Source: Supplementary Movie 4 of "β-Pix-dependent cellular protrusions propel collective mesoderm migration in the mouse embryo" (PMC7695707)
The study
The authors ask what β-Pix (Arhgef7), an activator (GEF) of the small GTPases Rac1 and Cdc42, does in the migration of nascent mesoderm at gastrulation. They compare wild-type mouse embryos with embryos lacking β-Pix in the epiblast and its derivatives, using live embryos and cultured explants.

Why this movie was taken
It is the mutant half of a pair of explant movies; the wild-type explant is a separate movie. Mesoderm was dissected from an E7.5 β-Pix mutant embryo, plated on fibronectin-coated glass and filmed by phase contrast, without fluorescence. There is a single panel, with cells of the explant and free substrate beyond its edge. Coloured lines are overlaid cell migration tracks, already drawn in full in the first frame; no meaning is given for the individual colours. Frames are 5 min apart for 4 h (49 frames). No clock or scale bar is visible in the frames seen.

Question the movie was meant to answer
How do individual mesoderm cells without β-Pix move over time, relative to the explant and to neighbouring cells?

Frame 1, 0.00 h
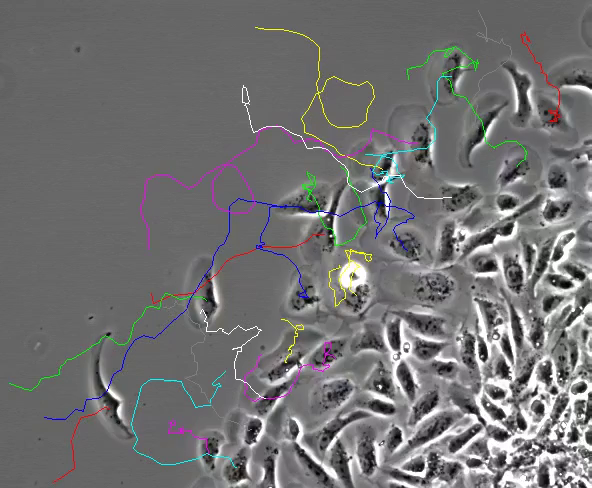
Nascent mesoderm forms when epiblast cells leave the epithelium through the primitive streak and migrate between epiblast and visceral endoderm. On fibronectin, such cells grip through integrins and advance by Rac1- and Cdc42-driven actin protrusion. In other cell types, β-Pix brings this GTPase activation to adhesions, helping to keep one stable front and turn over attachments. Here cells lacking β-Pix are tested for whether they can move, hold a direction and stay coordinated with their neighbours.

The explant has already attached and spread: a crowded, refractile core grades into a layer of flattened, mostly spindle-shaped cells, then into loosely connected or fully separate cells on free fibronectin. Several edge cells carry broad, thin lamellae and some are crescent-shaped, so losing β-Pix has not abolished spreading or protrusion. Their long axes and lamellae point in varied directions rather than uniformly outward. One very bright, rounded cell near the margin is probably dividing or dying.

The tracks, which already show the whole 4 h, include long outward paths but also loops, sharp turns and tight tangles, suggesting motile cells whose direction often fails to persist. Whether that exceeds normal mesoderm behaviour needs the wild-type movie.

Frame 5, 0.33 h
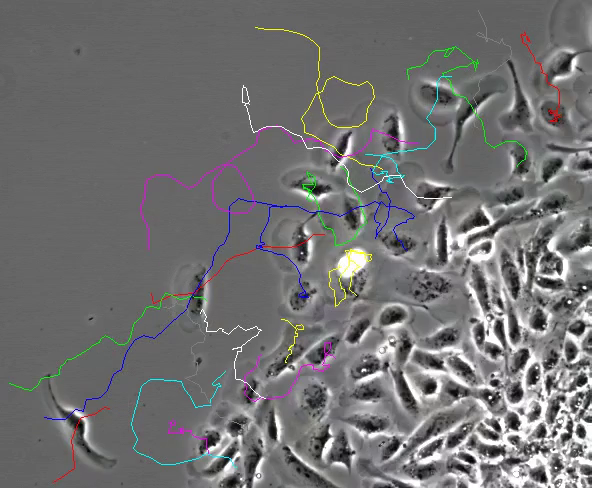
Loss of β-Pix leaves the protrusive machinery working: over 20 min several edge cells travel appreciable distances, but each on its own course. The outermost crescent cell glides outward roughly broadside, turning as it goes and keeping its curved shape, so one front can hold for at least this long. Near the upper margin, several cells also shift outward, while another rounds up its body and heads back toward its neighbours behind a broad lamella. A nearby spindle cell fans out at one end and stretches a thin tail, suggesting that its rear releases slowly.

Behind them, spindle cells slide past one another and exchange neighbours, and a few shorten into ovals, while a very large, flat cell hardly moves. Other GEFs probably sustain Rac1 and Cdc42 activity, with local contacts and adhesion differences deciding direction. The bright round cell stays in place and becomes elongated, but division is not resolved.

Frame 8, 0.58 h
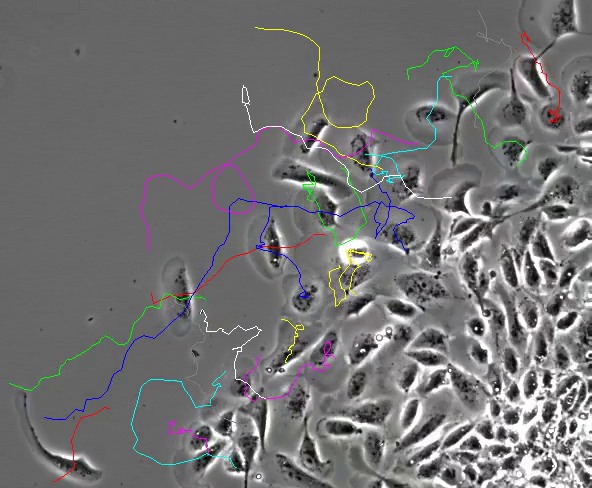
The mutant cells keep a usable front, and several at the margin now make real outward progress. Two cells on the free fibronectin advance behind broad lamellae on their outward side, with the cell bodies trailing close behind, so Rac/Cdc42-type protrusion can stay polarised for at least 15 min without β-Pix. The outermost crescent cell also moves on, but its body slides toward one end while the other arm draws out thin, which suggests that its front is becoming uneven.

Rear release looks less uniform. The fan-shaped cell's tail end has hardly moved since the last note and the tail has thinned, probably because old adhesions there are turning over slowly; wild-type cells can do this too.

Within the layer, neighbours keep changing around the nearly stationary flat cell. One spindle shortens to an oval, then lengthens again, so cells repolarise within minutes. The bright cell now shows a dark central bar, compatible with mitosis, but no daughters are visible.

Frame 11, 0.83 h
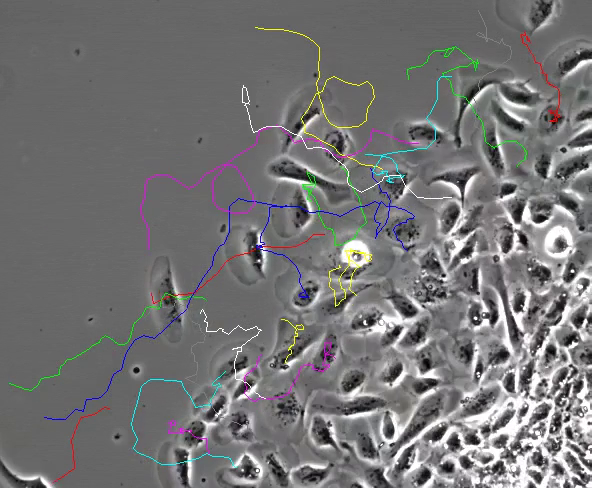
The mutant cells can also let go at the rear, but not all at the same pace. A large cell at the far upper margin moves outward and loses its thin tail by 0.75 h, parting from its neighbour, and a small cell beside the fan-shaped one withdraws its long upward process in the same interval. The fan-shaped cell's own tail only shortens by about a third and thickens, and its end is still anchored at 0.83 h. Slow rear release is therefore a feature of that cell rather than of the mutant explant as a whole; adhesions there probably turn over at a pace that varies between cells.

The two lamella-led cells keep their outward fronts and advance slowly, while the crescent cell travels faster and has nearly left the field. At the lower margin a tight cluster loosens into a string of cells, suggesting that cell contacts there are easily undone.

Inside the layer, a spindle cell stretches markedly and fans out at its outward end. Another cell rounds up with a bright halo, either entering mitosis or losing grip. The first bright cell remains round, without visible daughters.

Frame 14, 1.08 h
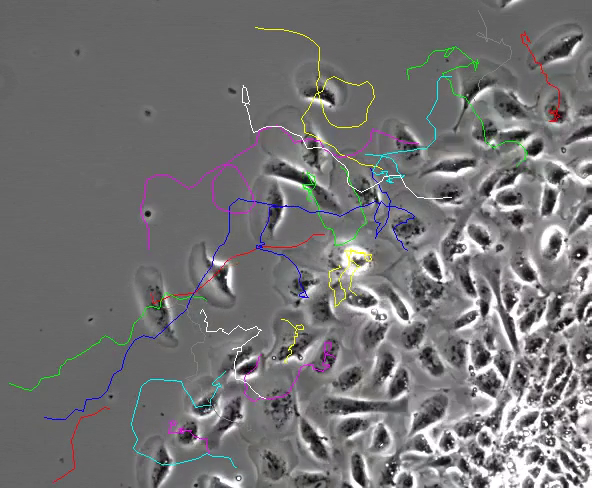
Individual mutant cells reset their front within minutes. At the upper margin, a cell that was elongated pulls in its trailing end and by 1.00 h is a compact crescent with its lamella facing free fibronectin. One of the two lamella-led cells speeds up, bends into a crescent and gains on the slower cell ahead, so neighbours differ in speed as well as direction. β-Pix is therefore not required to rebuild one dominant front; other GEFs probably supply the Rac1 and Cdc42 activity.

Just behind the margin, a triangular cell keeps a thin tail until 1.00 h, then becomes a spindle lying across its former tail, suggesting abrupt adhesion release. Deeper in, one cell contracts, opening a gap, while a spindle extends a blunt end toward the core.

The second rounded cell is now oval with a thinner halo and no daughters, so its rounding was more likely a temporary loss of grip than mitosis.

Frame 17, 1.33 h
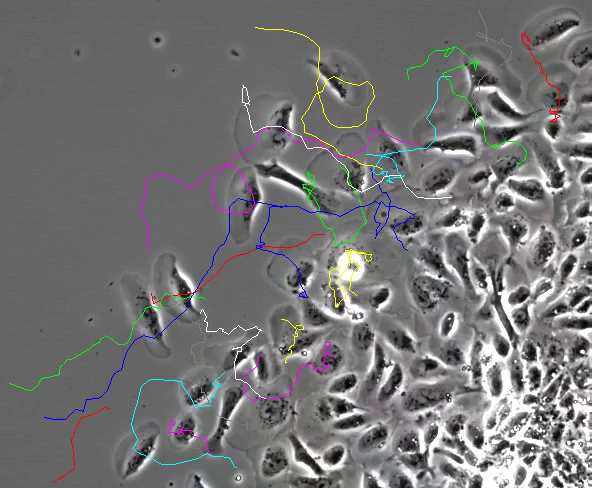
The mutant cells keep building polarised fronts, but a front can now be seen swinging off course. The crescent cell at the upper margin, which faced free fibronectin at 1.08 h, rotates so that its lamella points sideways along the explant edge, leaving a short spike behind. Rac/Cdc42 activity has probably shifted along its edge, without loss of polarity. Other edge cells point outward: one spindle broadens into a crescent, and the fast lamella-led cell closes almost all the gap to the slower leader, so contact may soon test whether they repel.

Tails again let go abruptly. The fan-shaped cell finally loses its long-anchored tail between 1.17 and 1.25 h and its body shifts outward by 1.33 h, and a long process deeper in collapses by 1.33 h. Near the core, another spindle fans a broad lamella outward from a stretched stalk.

The second rounded cell has flattened as a single cell, arguing against mitosis. The first remains round and undivided, making ordinary mitosis less likely.

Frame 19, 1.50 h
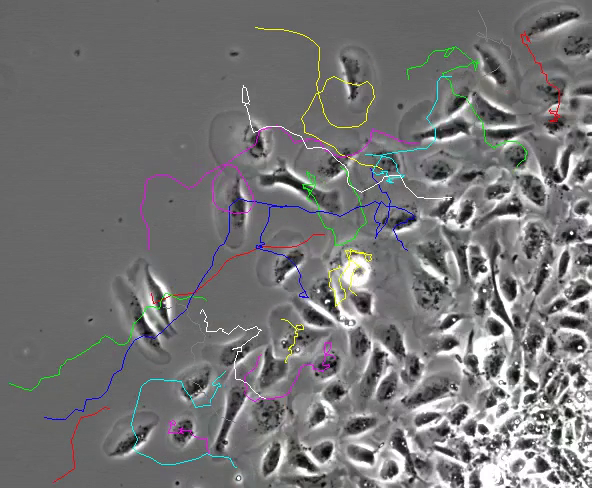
Contact between the two lamella-led mutant cells has now come: the follower closes the last gap and by 1.50 h lies lengthwise against the leader's rear. Neither backs away. The leader keeps its outward lamella but gains little ground, while the follower's broad front largely disappears where it meets its neighbour. In other mesenchymal cells, contact lowers Rac1 activity and protrusion at the contact and raises them at the free edge (neural crest, PMC2913244). The first step may be happening here, but 10 min is too short to judge repulsion.

The upper crescent cell completes its turn, withdrawing its spike and gliding broadside toward where its lamella now points. The turn was thus real steering, with the body following a moved front. A large cell at the upper margin, left facing free fibronectin (the large upper-margin cell), makes a clear outward step behind a widening lamella, and another edge cell separates from the cells behind it.

Nearer the core, the fan on the stalked cell narrows to a thin process as its body slides outward, so that front did not last. Beside it, a bright rounded body appears against a granular cell by 1.50 h, probably a cell losing grip. The first bright cell remains undivided.

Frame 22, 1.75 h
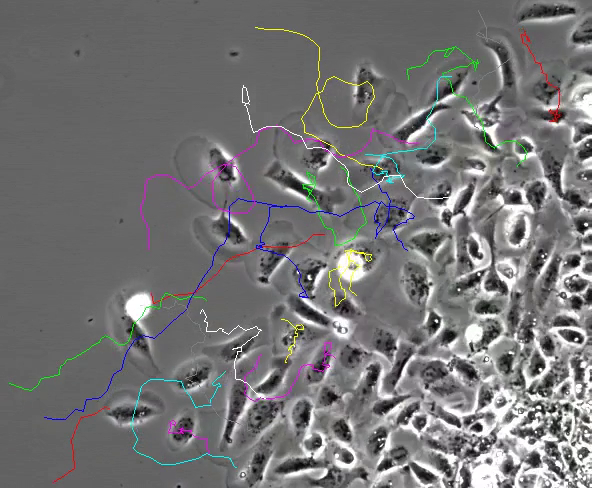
The contact between the two lamella-led mutant cells ends in rounding, not in either cell turning away. By 1.58 h the follower contracts into a bright body with retraction spikes, and by 1.67 h it is a smooth sphere perched at the leader's rear. Pulling in this fast requires strong cortical contraction and loss of most substrate grip: mitotic entry is plausible, but detachment or death is not excluded. The front loss I linked to contact at 1.50 h may therefore have been the start of rounding. The leader keeps its lamella but gains little ground.

Inside the layer, the second rounded cell, flat and granular since 1.33 h, rounds again by 1.58 h, so the same cell loses and regains its grip; no daughters are visible in either case.

Elsewhere, fronts persist: the large upper-margin cell strides outward, and the spindle beside it compacts into a crescent with an outward lamella. The upper crescent cell keeps gliding toward the explant. Deeper in, two adjoining cells part, and a stretched spindle drops one tail between 1.58 and 1.67 h.

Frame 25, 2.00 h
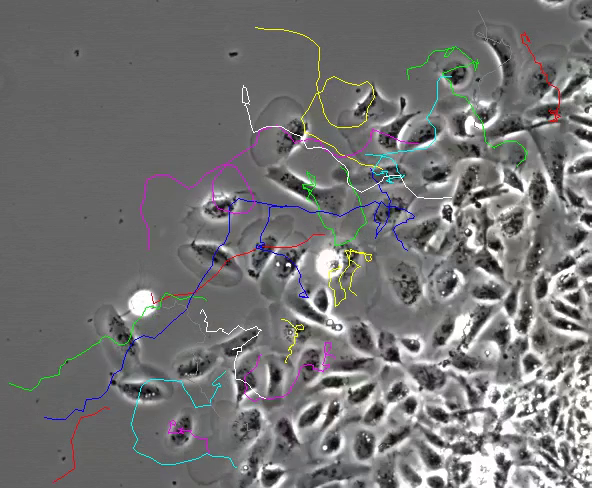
Two edge cells now turn off their outward course, while a third strides out, so fronts in this mutant explant stay strong but keep being re-aimed. The large upper-margin cell swings its lamella toward its lower neighbour. Its body then contracts and brightens by 1.92 h, and by 2.00 h it lies turned, with only a small, ragged front. That neighbour also shifts its lamella from its outward side to its lower flank. The cells are close, so contact may contribute, but spontaneous drift of Rac/Cdc42 activity is equally possible. Just behind them, another cell (the strider) advances markedly behind an expanding outward lamella.

The upper crescent cell's lamella narrows and a spike forms at one end, suggesting that its stable glide is ending. Near the lower margin, an edge cell glides broadside to the leader's tail.

The rounded follower remains a single sphere. The first bright cell, previously nearly stationary, shifts outward while undivided, probably carried by the flat cell touching it. Deeper in, the cell that had rounded twice flattens again by 2.00 h, still single.

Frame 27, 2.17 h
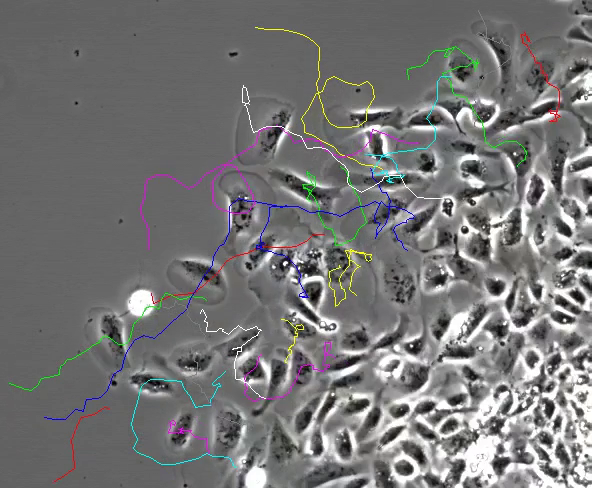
The long-rounded first bright cell now settles back onto the fibronectin: its halo fades at 2.08 h, and by 2.17 h a flatter, granular body lies beside its neighbour. No daughter pair is resolvable, so reversible loss of grip or failed mitosis looks likelier than death or ordinary division. The rounded follower is still a sphere, and another cell rounds up near the lower margin.

The large upper-margin cell rebuilds its front in 10 min. It swings around from its ragged state and pushes out a broad lamella on its upper side, almost opposite to its recent heading. Losing one front thus does not stop it from making another, probably because Rac1 activity re-concentrates at a new edge. The strider just behind it and the leader, by contrast, continue outward behind broad lamellae.

The upper crescent cell ends its glide, elongating into a spindle lined up with the cells behind. Its neighbour retracts a spike and shortens. Deeper in, a curved spindle stretches toward the nearly stationary flat cell.

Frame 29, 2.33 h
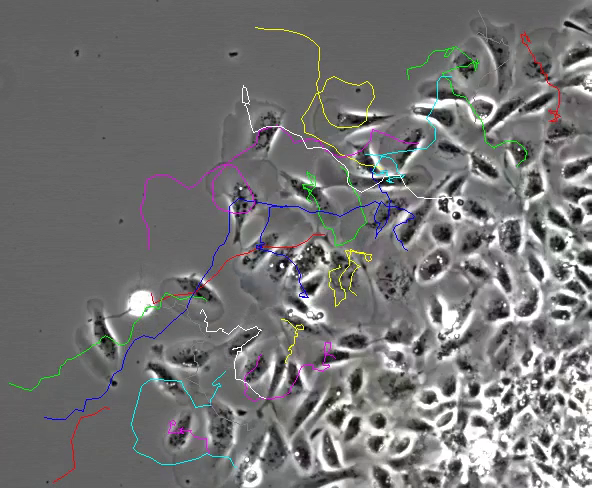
The strider's steady outward run starts to break up as its front divides. By 2.33 h it pushes a ragged new lobe from its upper side while a thin sheet remains on its outward side, and its body shifts only slightly, upward. Two protrusive sites, probably each with its own Rac1 activity, now compete; the next frames should show which wins. The large upper-margin cell keeps its rebuilt front: the lamella spreads wider and a tail tapers on the opposite side.

The former crescent cell now slides outward as a spindle, parting from the cell behind it. The leader also creeps outward, while the rounded follower stays behind as an undivided sphere joined to it by a thin strand, probably a retraction fibre.

The cell that rounded up near the lower margin shrinks its halo but is still round at 2.33 h, without visible daughters. Beside the stationary flat cell, two adjoining cells separate within 5 min, one compacting into an oval, which again suggests weak contacts.

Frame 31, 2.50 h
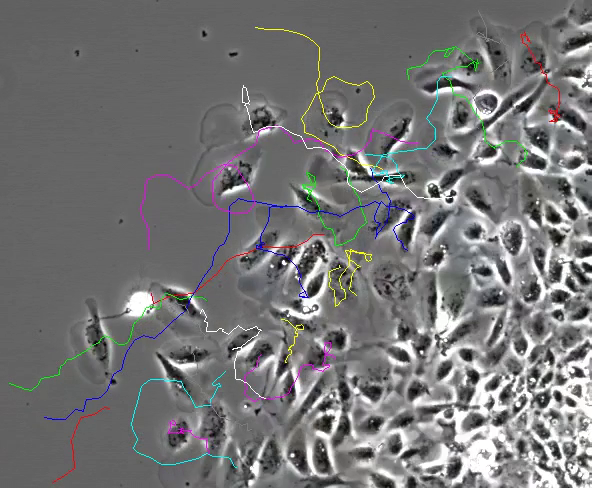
The strider resolves last note's split front: its outward sheet wins. By 2.42 h this sheet spreads as the upper lobe shrinks, and by 2.50 h the body has turned in line behind one broad outward lamella. Competition between protrusions, probably for a limited pool of Rac1 activators and membrane, can thus settle on one front within 10 min without β-Pix. The large upper-margin cell pulls in its tail by 2.42 h, moves up and fans its lamella outward, bringing it very close to the strider's.

The former crescent cell abandons its spindle shape: its long rear end collapses at 2.42 h, and by 2.50 h it is compact behind a new lamella facing free fibronectin. The cell behind it also shortens into an oval, withdrawing inward, so their gap widens. Loss of contact tension or contact repulsion could explain this.

The leader edges outward, while the rounded follower stays undivided. The rounded cell near the lower margin settles by 2.50 h without a clear daughter pair, another apparently reversible rounding. Deeper in, an oval cell beside the stationary flat cell shrinks back and spindles rearrange around it.

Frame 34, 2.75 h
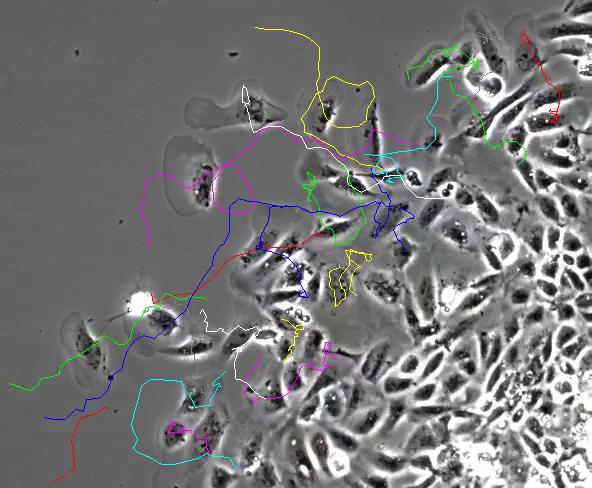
Two broad fronts meet and part here, and only one of the two cells keeps travelling. The large upper-margin cell's lamella touches or overlaps the strider's at 2.50 h. The large upper-margin cell then advances outward, and by 2.67 h only a narrow bridge is left between them; by 2.75 h they have separated. It becomes a clean crescent, whereas the strider's front shrinks on the contacted side to a lobe on a narrow neck and its body stops advancing. The cell that had lost its front at 2.00 h has thus overtaken the one that had been striding steadily. The strider's loss resembles local contact inhibition of protrusion, which would mean β-Pix is not essential for it, but competition within the cell is also possible.

The leader reshapes its outward lamella and advances, still tethered to the undivided sphere. Another upper-margin cell loses its broad front and narrows to a spindle, while a long spindle near the lower margin collapses into a compact cell.

A rounded cell further along the upper edge looks double at 2.67 h; division or an overlapping neighbour could explain this. Deeper in, the stationary flat cell draws in to a sharper oval without travelling, so contractility and migration are separable there.

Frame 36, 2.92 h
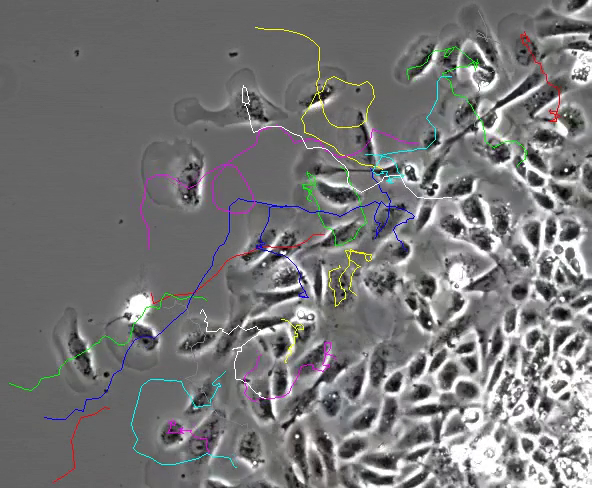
The mutant cells' fronts now succeed or fail on how well the body follows them. The large upper-margin cell translates well: its crescent body and broad lamella advance outward together. The strider no longer does: its outward lobe stretches farther on the narrow neck while a second lamella grows on its upper side, and the body barely moves. Two fronts, both probably Rac-driven, may be pulling against each other with neither rear side released.

The former crescent cell swings its lamella from outward to the upper side, and its body rotates behind it by 2.92 h, another re-aimed front. The leader narrows and gains little, and the strand to the undivided sphere no longer clearly reaches it. A follower cell slides outward past that sphere, leaving the spindle behind it, which compacts.

Deeper in, the cell that had already rounded twice has rounded a third time and respreads by 2.92 h, still without visible daughters, favouring repeated temporary loss of grip over mitosis. A nearby flat cell draws in its sheet and several cells bunch up, while spindles closer to the upper margin align end to end, so brief local order can form.

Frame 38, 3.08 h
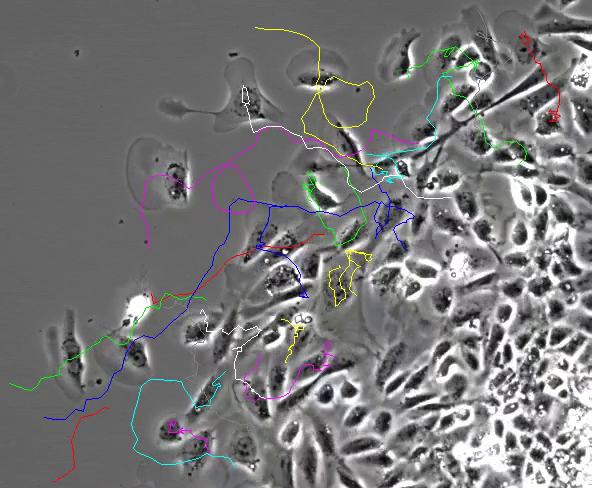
The strider's two competing fronts now begin to resolve. Its outward lobe reaches farther, but the neck thins to a thread and the tip shrinks to a knob, while the lamella on its upper side lengthens. The body still barely moves, so the outward lobe is probably losing Rac-driven protrusion while its tip stays anchored.

The large upper-margin cell and former crescent cell again show strong coupling of front and body: the large upper-margin cell keeps advancing outward, and the crescent cell finishes its turn and glides upward, broadside. Farther along the edge, another cell leaves its neighbours as a new crescent with its lamella facing free fibronectin. The leader's lamella narrows and its advance slows, whereas the follower below the sphere moves on. The sphere withdraws its remaining strand and stays undivided.

Near the large, flat cell, stretched cells snap back between 2.92 and 3.00 h, shifting outward as compact bodies and widening the space behind them. This suggests abrupt adhesion or contact release under contractile tension. The end-to-end spindles, however, draw out into a longer thin chain.

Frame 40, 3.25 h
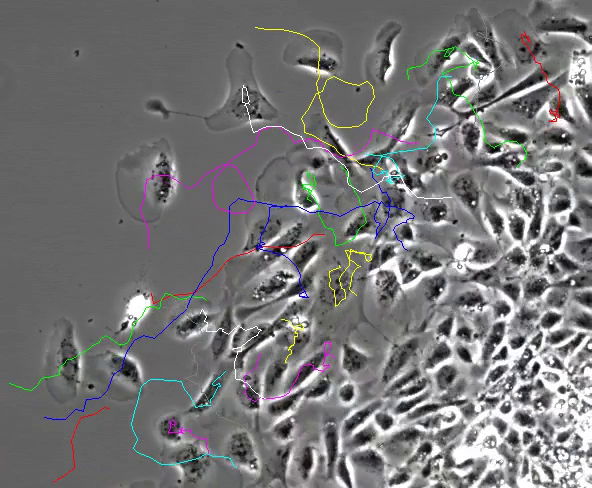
The mutant cells differ in which end lets go. The strider's outward lobe is now a small knob on a longer, thinner thread, while its upper lamella stretches and tapers. Both extensions remain anchored and the body barely moves, so the upper front has not yet won. By contrast, the large upper-margin cell still couples front to body and carries its broad lamella outward. The former crescent cell continues upward, and the newer crescent moves away from the explant, although its lamella narrows. The leader gains little, while the follower below the undivided sphere moves outward.

Just inside the margin, the end-to-end alignment proves brief: one branch disappears by 3.17 h, and by 3.25 h the long process has withdrawn to a frayed tip. Tension probably broke a weak contact or adhesion. Beside it, a cell overlain by a pair of bright vesicles lifts and brightens at 3.17 h, then flattens by 3.25 h, probably a reversible contraction within 10 min. Another cell nearby expands its lamella with little body displacement, showing again that protrusion alone does not ensure migration.

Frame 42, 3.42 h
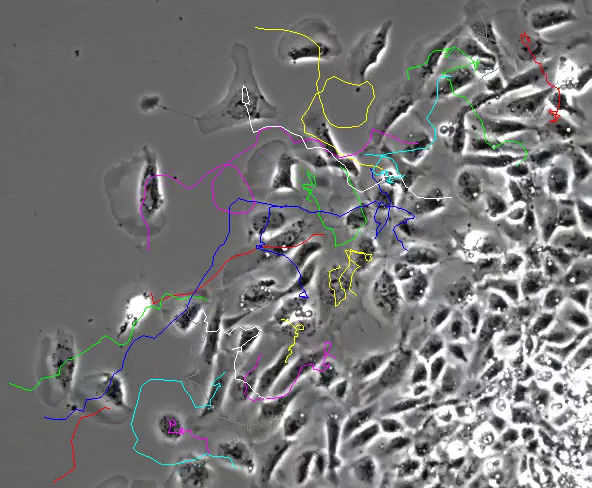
The mutant cells show that a lagging body can still catch up with its front. The cell just inside the margin, which had spread a lamella with little displacement, now shifts forward into that sheet: it turns triangular by 3.33 h and sits well ahead of its former rear by 3.42 h. Protrusion came first and movement followed, probably once rear adhesions yielded to contraction.

The strider remains in stalemate. Its knob creeps farther on the thread and its upper lamella persists, while the body hardly moves. The large upper-margin cell keeps moving outward behind a broader, more ragged lamella, and the former crescent cell glides on. Below the undivided sphere, the follower swings its lamella toward its lower flank as its body shifts that way, while the leader gains little.

The frayed process withdraws fully, leaving a shorter spindle. Several spindles below it now lie roughly parallel, so local order re-forms after breaking. The vesicle pair drifts away from the cell it had overlain.

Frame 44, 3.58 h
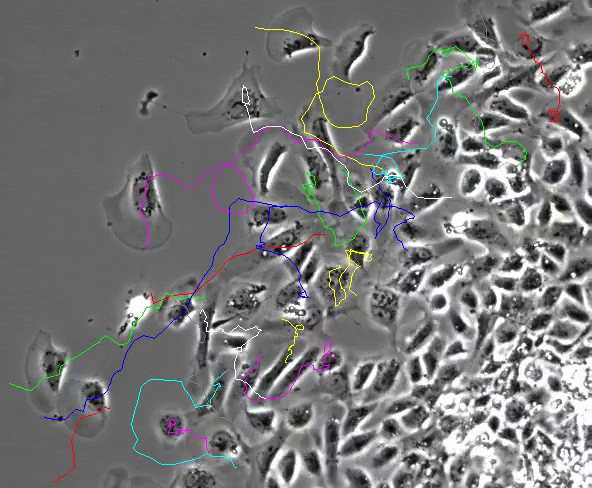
The strider's stalemate now breaks, but not as I expected: its upper lamella, which seemed to be prevailing, collapses to a thin spike by 3.50 h. A broad sheet on the side facing the knob reaches farther outward while the thread grows fainter, so protrusion has probably shifted back there. The body still hardly moves.

The large upper-margin cell keeps one strong front but re-aims it: the lamella swings from its outward side to its lower end, and by 3.58 h the cell faces along the explant edge. The former crescent cell also tilts its lamella outward. The leader resumes outward movement, and the follower closes in until their lamellae touch or overlap, setting up another contact test.

Just inside the margin, the triangular cell narrows to a curved spindle. Deeper in, the parallel spindles shorten into compact bodies and several cells gain bright halos, so local order breaks again, probably through contraction and rear or contact release.

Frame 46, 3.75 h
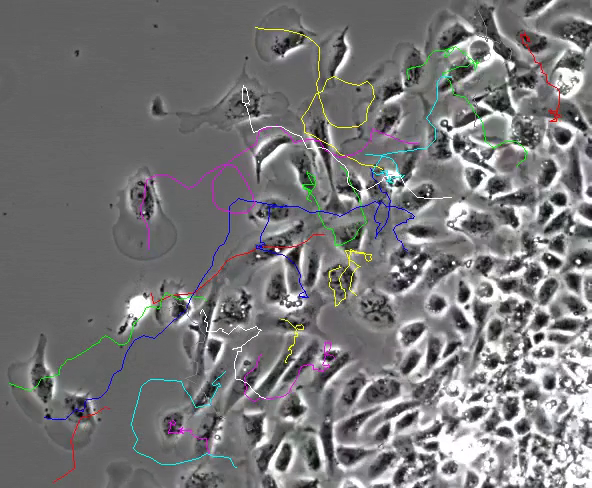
The mutant leader and follower stay close together but do not visibly repel each other over these 10 min. Both shift outward: the leader draws its body into a spindle with a long trailing tail on its upper side, while the follower keeps a smaller lamella on its lower flank. Any contact inhibition is weak or slow here, and brief overlap may be tolerated.

The large upper-margin cell consolidates a single rounded lamella at its lower end and shortens its opposite end, yet its body hardly advances. The front is re-aimed, with translocation lagging. In the strider, the outward sheet narrows and turns ragged as it nears the knob, so the shift of protrusion I inferred has not yet produced movement. Just behind it, the curved spindle bends sharply and leaves a tapered tail.

Deeper in, the haloed cells brighten further at 3.67 h, then flatten into stretched strips around newly opened spaces, suggesting contraction followed by respreading. Beside the nearby vesicle pair, another gap closes as flattened cells spread into it.

